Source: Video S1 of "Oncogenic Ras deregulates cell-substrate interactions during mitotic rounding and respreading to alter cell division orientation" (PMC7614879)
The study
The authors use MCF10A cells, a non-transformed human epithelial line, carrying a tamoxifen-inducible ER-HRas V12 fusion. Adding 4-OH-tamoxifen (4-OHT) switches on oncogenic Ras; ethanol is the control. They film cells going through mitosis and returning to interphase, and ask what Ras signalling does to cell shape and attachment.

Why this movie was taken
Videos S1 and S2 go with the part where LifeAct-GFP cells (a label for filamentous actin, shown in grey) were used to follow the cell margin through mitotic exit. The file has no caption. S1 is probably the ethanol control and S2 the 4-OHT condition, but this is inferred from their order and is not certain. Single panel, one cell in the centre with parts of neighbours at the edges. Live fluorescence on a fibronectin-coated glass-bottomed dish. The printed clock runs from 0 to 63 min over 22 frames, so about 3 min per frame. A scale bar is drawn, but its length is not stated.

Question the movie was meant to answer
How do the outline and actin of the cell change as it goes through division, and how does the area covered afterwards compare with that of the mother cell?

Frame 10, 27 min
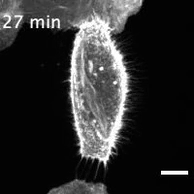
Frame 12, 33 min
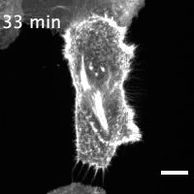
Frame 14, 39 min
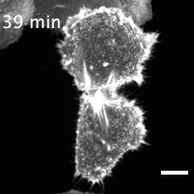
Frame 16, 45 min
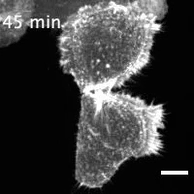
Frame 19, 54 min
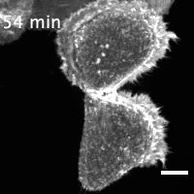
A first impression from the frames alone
Axial actin spikes at the furrow are offset between daughters and arise from an older ridge. Seen: the frayed internal line at 27-30 min becomes thick, bright bundles within about 3 min as the waist narrows. By 36 min two spikes taper from the furrow into the upper half and a central one tapers into the lower half between them, so they alternate across the furrow. They shorten and are nearly gone by 51 min. Known: a contractile ring runs around the equator, across these bundles. Inference: constriction may gather membrane into pleats, or capture and load pre-existing basal actomyosin along the axis. The origin from an interphase-like ridge suggests actin architecture carried through mitosis decides where stress concentrates in the furrow.

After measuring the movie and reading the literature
Old actin cables at the dividing cell's furrow
In one control cell that stays flat while dividing, two of three actin spikes at the furrow lie along a cable present before division; one of these brightens strongly, and the spikes then shrink towards the new cell boundary.

What cannot be tested comes first. The movie carries one actin label, with no depth, membrane, myosin or adhesion marker and no cutting or drug experiment, and it shows one cell. It can say where actin is, not what it does.

A cell dividing on fibronectin usually rounds up and pinches with a ring of actin around its equator. This control MCF10A cell stays long, and through metaphase keeps an S-shaped actin ridge along its length. The first reader proposed that spikes at the furrow grow out of that ridge.

Two of three spikes fit. The upper-left one stays within about 1.1 um of the old ridge from frame 8 to 13. The lower one lies along the ridge's lower course and rises from 121 grey levels at frame 10 to 211 at frame 12, while parallel control corridors stay at 118-138 and a neighbour does not change. Clipping makes that a lower bound. Both then shorten towards the furrow; the upper one is gone by frame 18.

Several measurements count against the stronger reading. The third spike appears where no ridge was seen. The lower ridge is at background at frame 10, and my peak search there often reached its limit, so positional continuity is weaker for that spike. The upper spike only regains its metaphase brightness. The waist measure does not show constriction preceding the brightening. The 'alternation' is mostly one slanting cable crossed near its bend. An interphase origin is not seen.

The best reading, at about 55%, is that actin bundles left in a flat dividing cell are thickened and drawn in when equatorial contractility starts. By eye, axial bundles are present in two of two unrounded LifeAct cells (this one and Ras+MEKi stills) and none of one rounded Ras cell (Video S2). Those numbers, with drug treatment also differing, cannot establish that rounding matters. Passive folding is a serious rival.

The paper prints this cell in Fig S1A with the spikes visible, but the passages read use it for outline and footprint memory and do not describe the bundles. By eye, its 6-min panels match frames 3 min apart on the movie clock, so rates are uncertain twofold. The nearest paper opened describes adhesions under the furrow that resist closure from below, without axial actin bundles. Two 1993 papers on actin in dividing and respreading cells could not be opened. This is a real, modest observation in one cell: a new example of adherent actin meeting the furrow, with mechanism open.

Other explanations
(1) Passive pleats of membrane and cortex: explains taper, timing and the new upper-right spike; the 'ridge' could itself be a fold or the edge of the rounding body over a flat foot. Against: the upper line is present, in place, many frames before constriction. Not testable with one label. About 27%. (2) New furrow-nucleated bundles that overlap the ridge by chance: fits the upper-right spike and the lower ridge's loss of contrast at f10; against it are faint aligned lower peaks at f9-f11 and the unbroken upper line. About 13%. (3) Projection, focus or display artefact: the matching panels are maximum projections and highlights clip; but controls and neighbour stay flat and tips move coherently. About 5% as whole explanation. (4) Ras effect: not supported; this cell is labelled Control and the other example is MEK-inhibited.

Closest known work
Nearest opened: PMC4949487 (passages). HeLa on high fibronectin have mitotic focal adhesions beneath cell body and furrow that resist ingression from below; those under the furrow are small, dynamic and disappear just before ingression. Same: adhesion-linked structure at the base of the furrow. Differs: adhesions, not axial actin bundles. Left as new: a lengthwise bundle followed from metaphase into 2 of 3 furrow spikes in one cell. PMC5673306 (passages): RPE-1 equatorial network starts randomly oriented, aligns along the equator and contracts pole-to-pole without detectable tension rise; cortical, no axial bundles in passages read, and a caution against assuming axial load. PMC3742740 (passages): integrin at the base of the furrow on fibronectin; no axial bundles in passages read. PMC10104879 (search result only): newly bound mitotic integrins do not engage actomyosin. PMC2200143 and PMC2119576 (1993, actin in dividing and post-mitotic cells) are likely the nearest older work but could not be opened, so earlier description cannot be excluded.

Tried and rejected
Fixed-box means were confounded by margins entering the boxes. Wide row-by-row peak search jumped to cortex and puncta. Narrow-corridor peak search is informative for the upper line but its +/-5 px limit makes it a weak test for the lower one; my first draft overstated both. Frame-wide brightening rejected: neighbour 66-68 over f6-f13. No repeated frames: all frame-to-frame differences above 8 grey levels. S2 f14-f23 searched by eye: no axial spikes; the corridor measurement was not run there, as there was no ridge to trace. Ten literature searches turned up no paper on inherited axial bundles at the furrow.

